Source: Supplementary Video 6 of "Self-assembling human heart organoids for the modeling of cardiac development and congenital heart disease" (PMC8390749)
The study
The authors grow three-dimensional heart organoids from human pluripotent stem cells, floating in round-bottom 96-well plates, by switching Wnt signalling on, off and on again with small molecules. They examine the cell types, structure and function of the organoids, and also culture some in diabetes-like medium.

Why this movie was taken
It is part of the description of organoid structure, made alongside confocal imaging of fixed organoids. India ink, a dark contrast dye, was added to the medium to bring out structural detail, and a live organoid was recorded under a light microscope. The image is greyscale transmitted light, a single panel, with no fluorescent marker; the ink absorbs light and looks dark, but thick tissue can look dark too. The cell line, organoid age, magnification, frame interval and total duration are not stated for this movie. The white bar at lower right is presumably a scale bar, but its length is not given.

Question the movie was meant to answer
What structural detail does the ink reveal in a live organoid, and which parts of the tissue, if any, move?

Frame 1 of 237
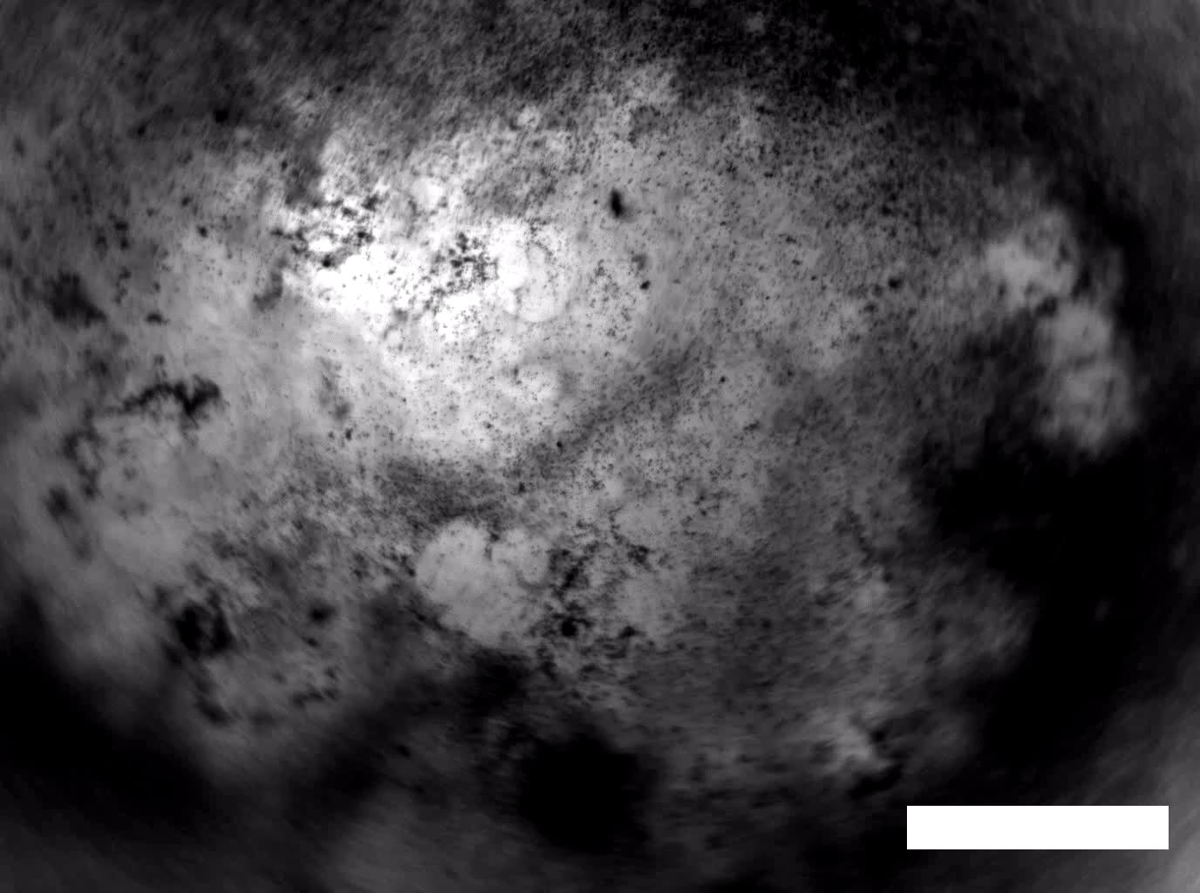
This heart organoid is a ball of human cells that pushed pluripotent cells toward heart mesoderm when Wnt was switched on, then toward cardiomyocytes when it was blocked; the second activation favours epicardial-type cells. In the published organoids, cardiomyocytes share the tissue with epicardial, endocardial, endothelial and fibroblast-like cells, around internal chambers. Cardiomyocytes normally beat without nerves: spontaneous depolarisation releases calcium, myosin pulls on actin, and gap junctions spread the excitation, while non-muscle regions are dragged along passively.

India ink is a suspension of carbon particles too large to cross intact membranes, so it should settle on surfaces and collect in crevices, and its specks can serve as tracers of tissue movement. Here the tissue is uneven: one broad interior region transmits much more light, probably because it is thinner or overlies a cavity, and it contains rounded, smooth-edged lobes that could be small vesicles or cell clusters. Fine specks pepper the surface and clump in places, probably in folds, although pigmented debris or dead cells could look similar. The dense margin and lower patches could be thick tissue or pooled ink. Without a marker, no region can be assigned to muscle, and one still frame cannot show whether the organoid is beating.

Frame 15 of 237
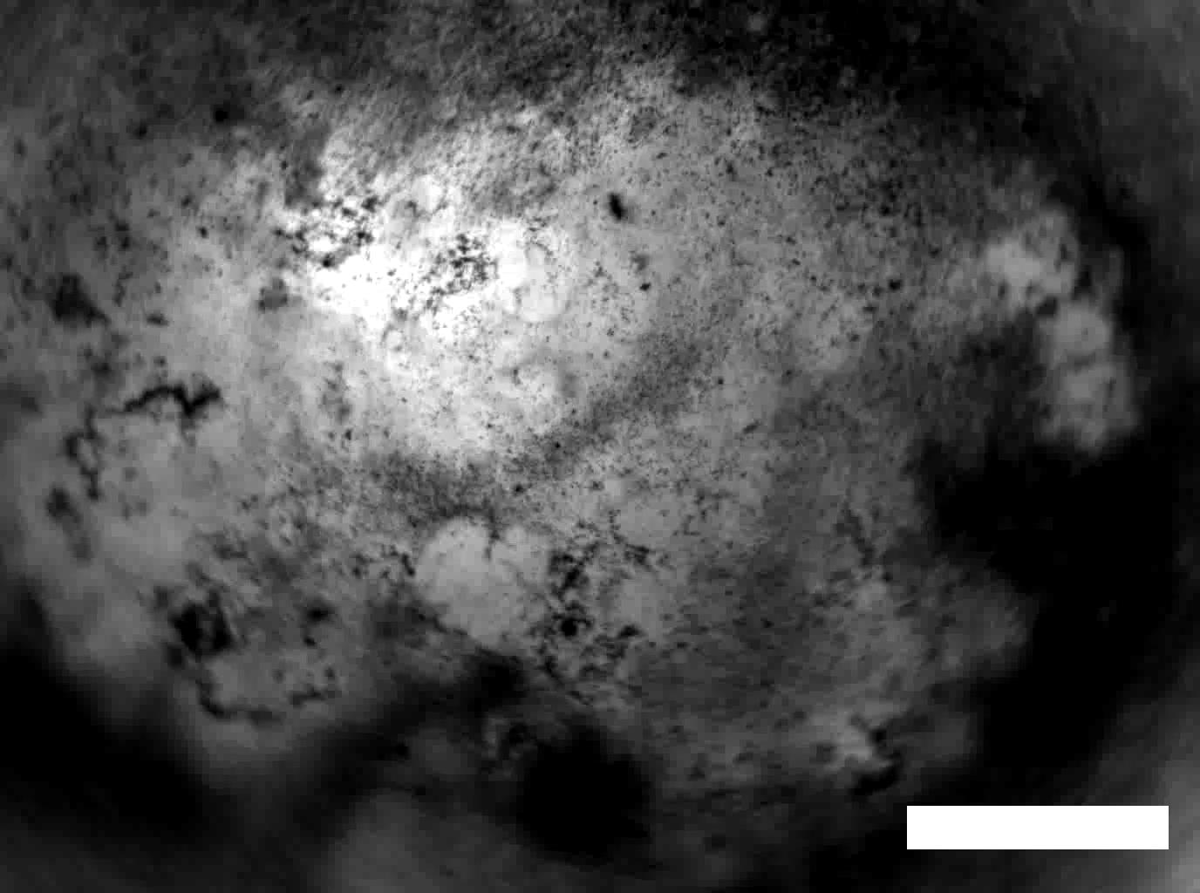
The organoid makes no new twitch here, but it is not fully at rest: its tissue creeps slowly into place, most likely finishing relaxation after a contraction just before the recording. The dense margin beside the outlying lobes eases outward in the first few frames, while on the flank a kinked crease and the ink chain below it drift toward each other, closing by about 2% of the scale bar's length. These movements slow steadily and run in different directions, which a shift of the dish or the focus alone would not produce. The isolated specks and rounded lobes otherwise keep nearly the same spacing.

The surface relief also becomes clearer. On the flank, soft patches sharpen into thin, kinked, partly connected lines, probably because the tissue is also settling in depth, although a small focus change could add to this. Their continuity supports carbon trapped in shallow creases between tissue lobes more than scattered dead cells, though strands of clumped ink stuck to the surface would look similar. The lobes remain pale with smooth borders, as expected if intact cell layers exclude the particles, but whether they are hollow remains unresolved.

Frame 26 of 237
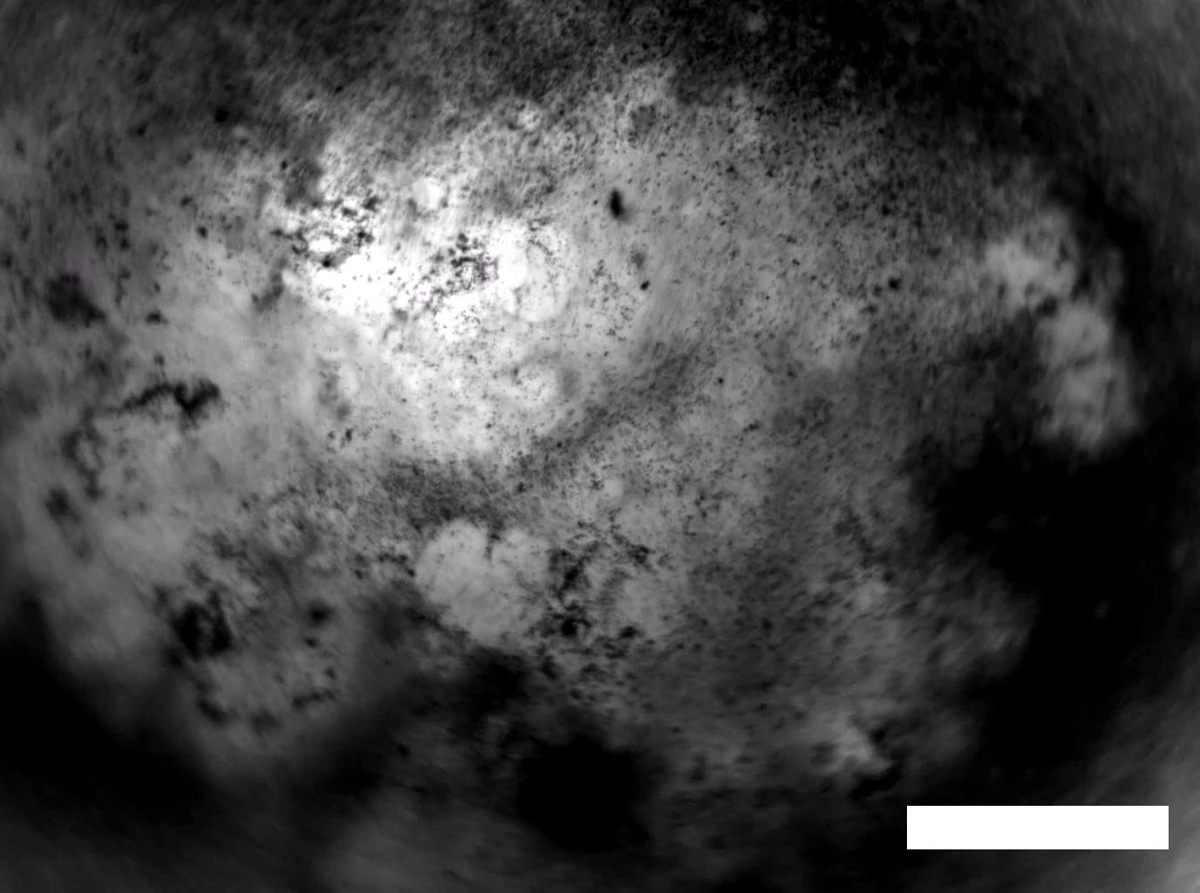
The organoid now contracts and relaxes, the first clear twitch, so it does contain working muscle. Much of the tissue deforms abruptly from about frame 21: the elongated ink speck at the edge of the thin bright region swings inward by about 6% of the scale bar, the dense margin beside the outlying lobes closes in by about 8%, and on the flank the kinked crease and the lower ink chain approach each other. A small pale lobe in the thin region moves slightly toward the speck. Such converging movements argue for shortening spread through the tissue rather than a nudge to the whole organoid. The outlying pale lobes hardly shift, so the strain is uneven. Calcium release presumably drives the fast actin-myosin force, but which cells pull and which are dragged cannot be told; the fine streaks at peak movement are probably motion blur, not fibres.

The flank lets go first, then the speck, then the dense margin. By frame 26 the flank marks and the speck have recoiled slightly past their resting places while the margin is still returning, so later-relaxing tissue may be stretching its neighbours. The creases also lose sharpness, which suggests some movement in depth.

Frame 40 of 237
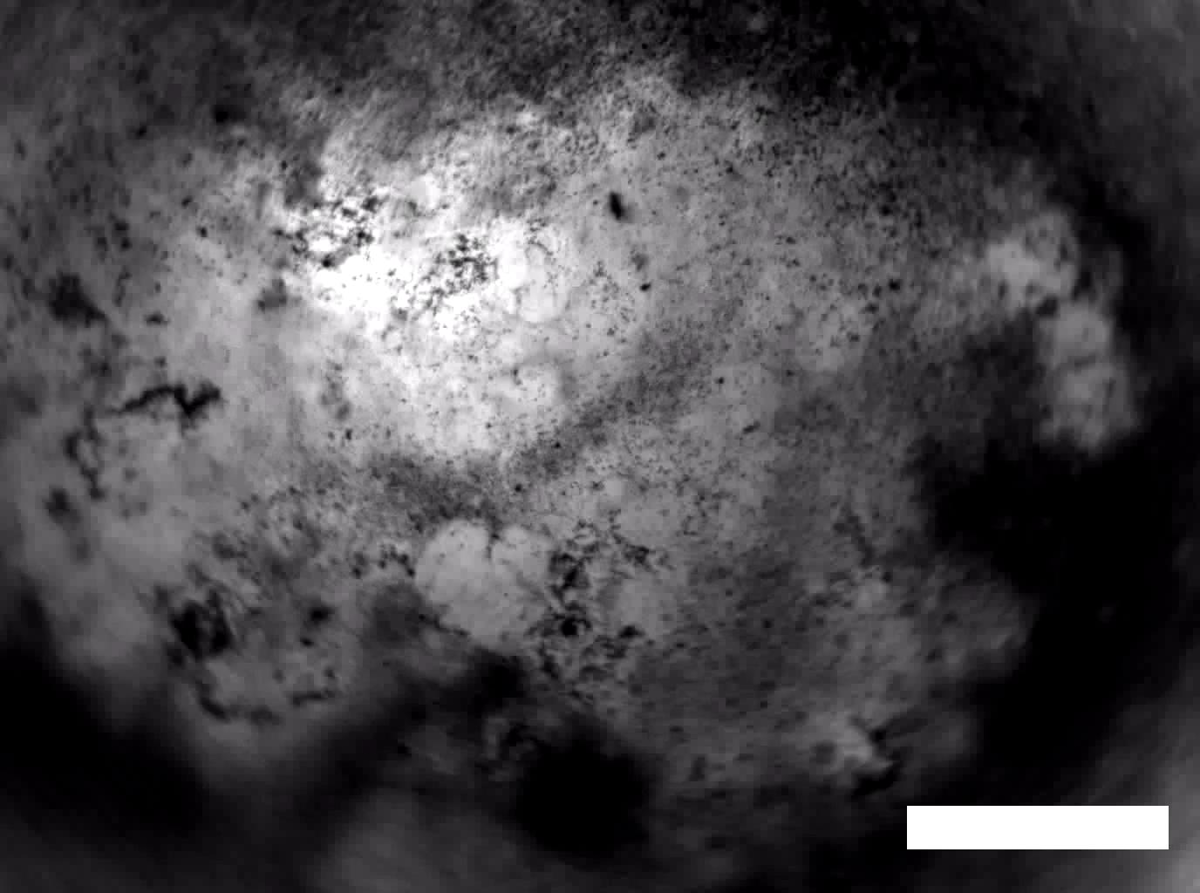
The organoid is in the quiet phase after its twitch: no new contraction is visible, and the tissue finishes relaxing slowly. The central ink clusters and the paired lobes below the thin region keep nearly the same spacing. The dense margin, however, eases outward by about another 1% of the scale bar, and the flank's crease and lower chain, which had recoiled past their resting places, creep back toward each other. The creases also sharpen gradually into kinked lines, and the outlying lobes on the opposite side gain a distinct dividing line without moving.

The repeat of the opening frames' slow creep after a beat favours tissue settling, both sideways and probably in depth, over a one-off focus change. Cardiomyocytes normally relax as calcium is pumped back into the sarcoplasmic reticulum and cross-bridges detach; the slower tail here probably reflects passive, viscous recoil of surrounding tissue and matrix. The pacemaker-like cells that presumably set the rhythm cannot be located, and one beat gives no rate.

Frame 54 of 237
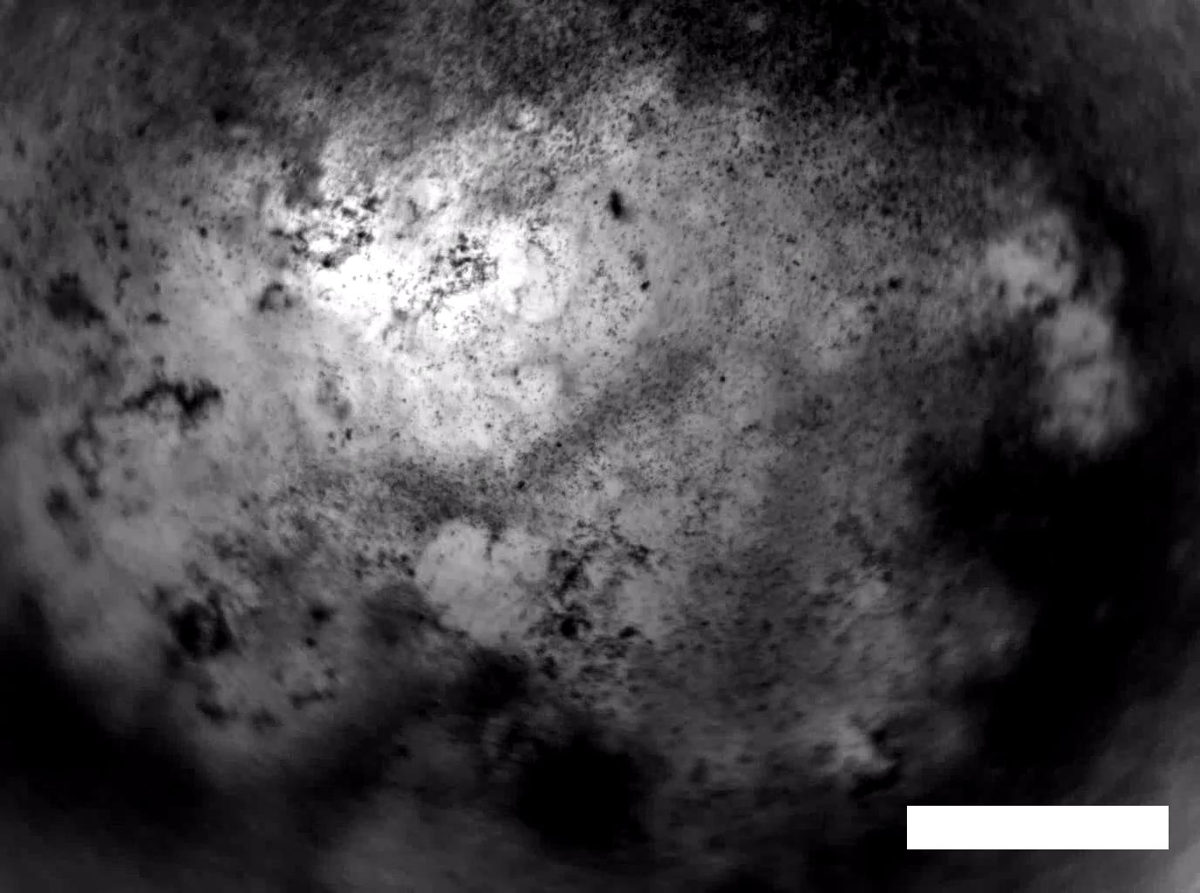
The organoid beats a second time, about 27 frames after the first, so its muscle is contracting repeatedly rather than giving one isolated twitch. The elongated speck swings inward, the small pale lobe across from it shifts slightly toward it, the dense margin beside the outlying lobes closes in, and the flank's crease and lower chain approach each other. The strokes match those of the first beat, which suggests the same muscle is recruited each time, probably through gap-junction-coupled cardiomyocytes driven by a spontaneous pacemaker. Without a frame interval the spacing gives no rate.

The speck is nearly home within about five frames and the flank even sooner, again recoiling slightly past its resting place, while the dense margin lags. The creases blur during the twitch and are only partly sharp at the end; because they also move sideways, some of the blur is motion, and the slower resharpening probably adds settling in depth. Its recurrence makes operator refocusing unlikely as the main cause. The outlying lobes again barely move, so they are probably weakly coupled mechanically to the contracting tissue.

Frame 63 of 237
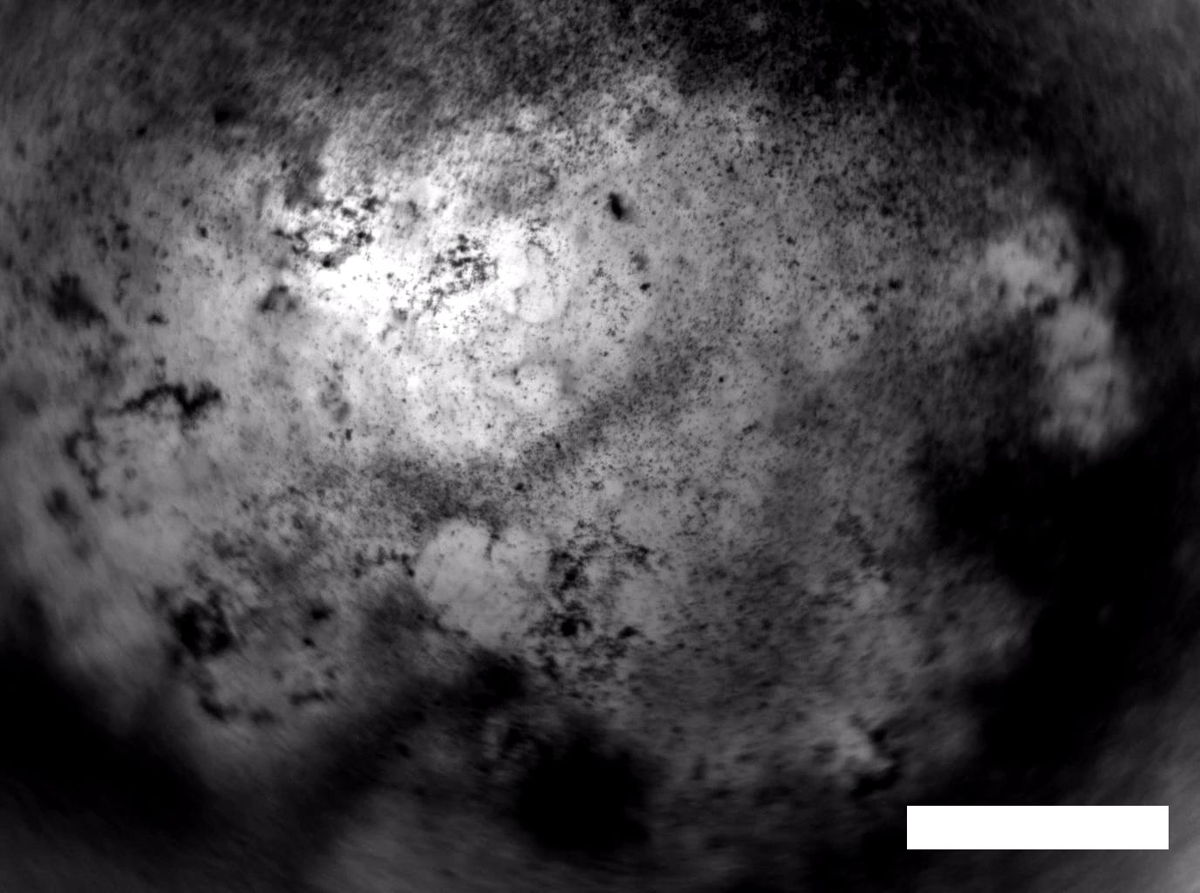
The organoid rests after its second beat, with most of its recoil already finished. The elongated speck, the central ink clusters and the small pale lobes stay within a tiny shift of one another, and no new shortening appears. The dense margin is still easing outward slightly, and on the flank the kinked line and the looped chain creep back toward each other by about 1 to 2% of the scale bar while they sharpen, so this part of the tissue is still settling sideways and probably in depth.

The same slow tail followed the first beat, which makes it look like a regular part of the mechanical cycle. Muscle force probably falls quickly as calcium is cleared, while the softer, viscous surroundings regain their shape later. Pacemaker cells would normally be depolarising slowly toward threshold during such a pause, but transmitted light shows neither voltage nor calcium. The stable ink pattern also suggests that the particles are attached to the surface or trapped in folds, not drifting freely in the medium.

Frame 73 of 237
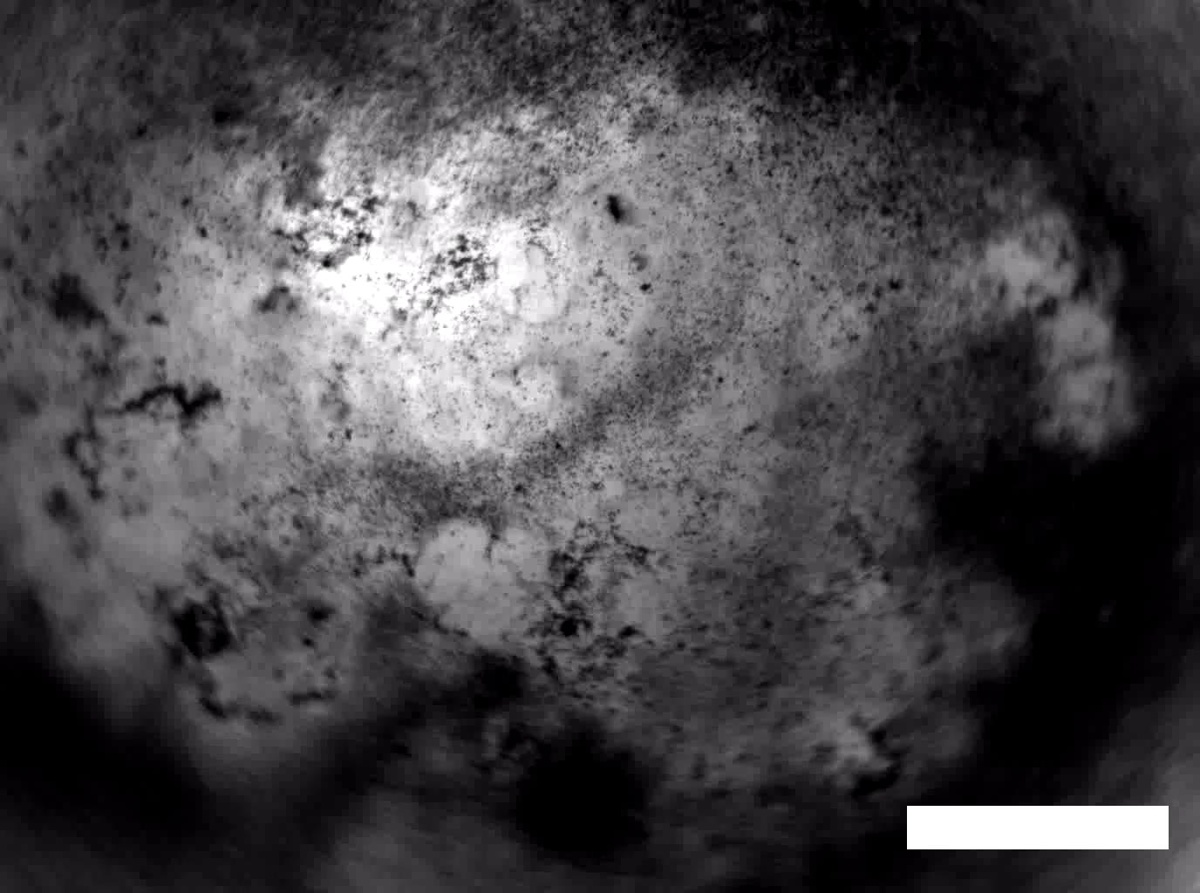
The organoid stays in its resting phase, with no third contraction. The central ink clusters and the small pale lobes keep their spacing, and the dense margin is nearly still. The elongated speck and the flank's lower chain continue a very slow creep, a small fraction of their beat movement, so a faint viscous tail runs through most of the pause. The bulk of relaxation nevertheless finished well before any further beat, which means that relaxation itself probably does not limit the rhythm.

The length of the pause is more likely set electrically, by how slowly pacemaker-like cells depolarise to threshold and how soon the cardiomyocytes recover excitability, though neither is visible here. The pause still falls within the spacing of the first two beats, so it gives no evidence of a missed beat or arrhythmia. Some of the finest specks look softer, but this is probably video compression rather than ink leaving the surface, since the larger deposits are unchanged.

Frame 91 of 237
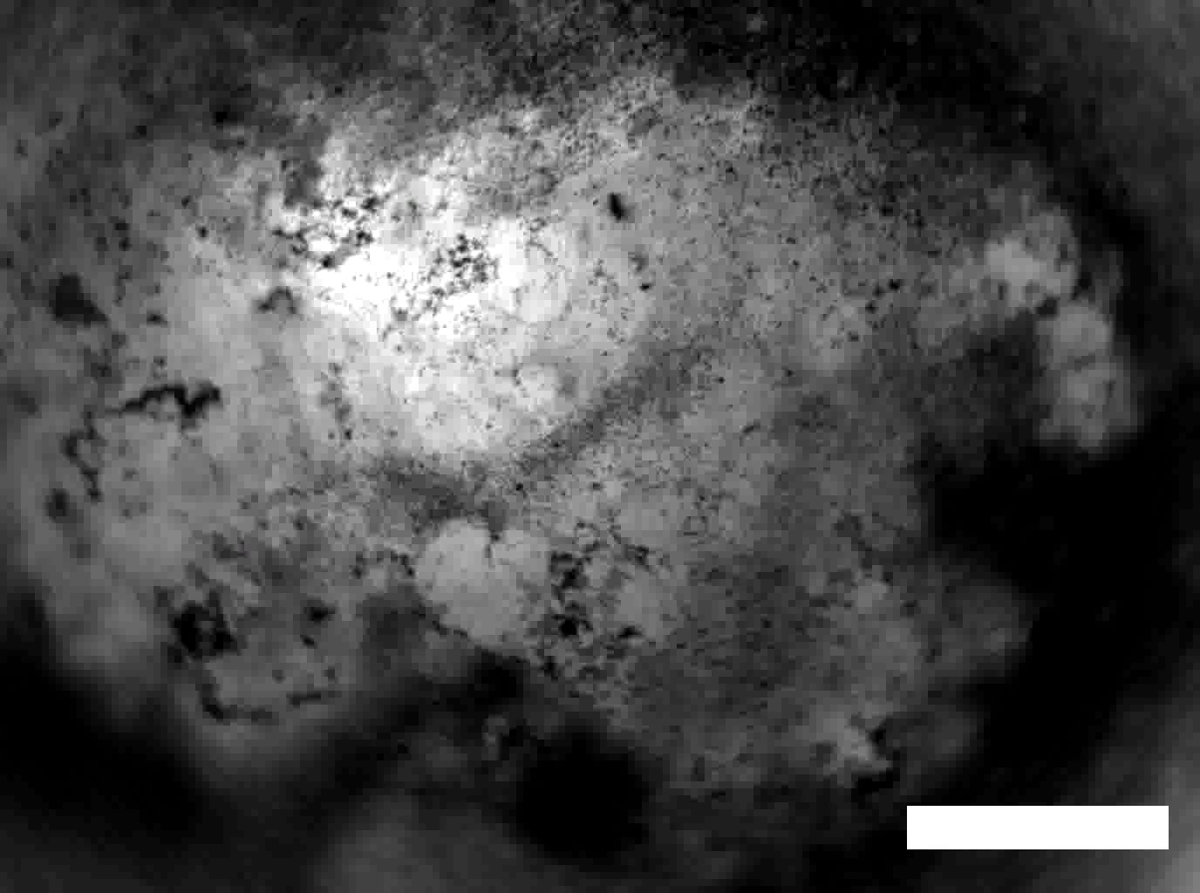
The organoid beats a third time early in this interval, about 27 frames after the second. From about frame 76 the elongated speck swings inward, a soft dark patch across the thin region seems to shift toward it, the dense margin beside the outlying lobes closes in, and the flank's crease and lower chain approach each other. The speck is most of the way back about three frames after its peak, then passes its resting place by about a tenth of its stroke and creeps back. The flank does the same, while the dense margin returns later without overshooting, so the still-contracted margin may briefly stretch tissue that has already relaxed.

The flank creases blur with the beat and sharpen again until the end, while a small pale round lobe at the edge of the thin region stands out more strongly during contraction and fades afterwards. These opposite changes support some movement in depth, since a uniform motion blur would not sharpen anything.

Two similar gaps are compatible with one steady pacemaker, though two gaps cannot prove regularity. The outlying lobes again hardly move.

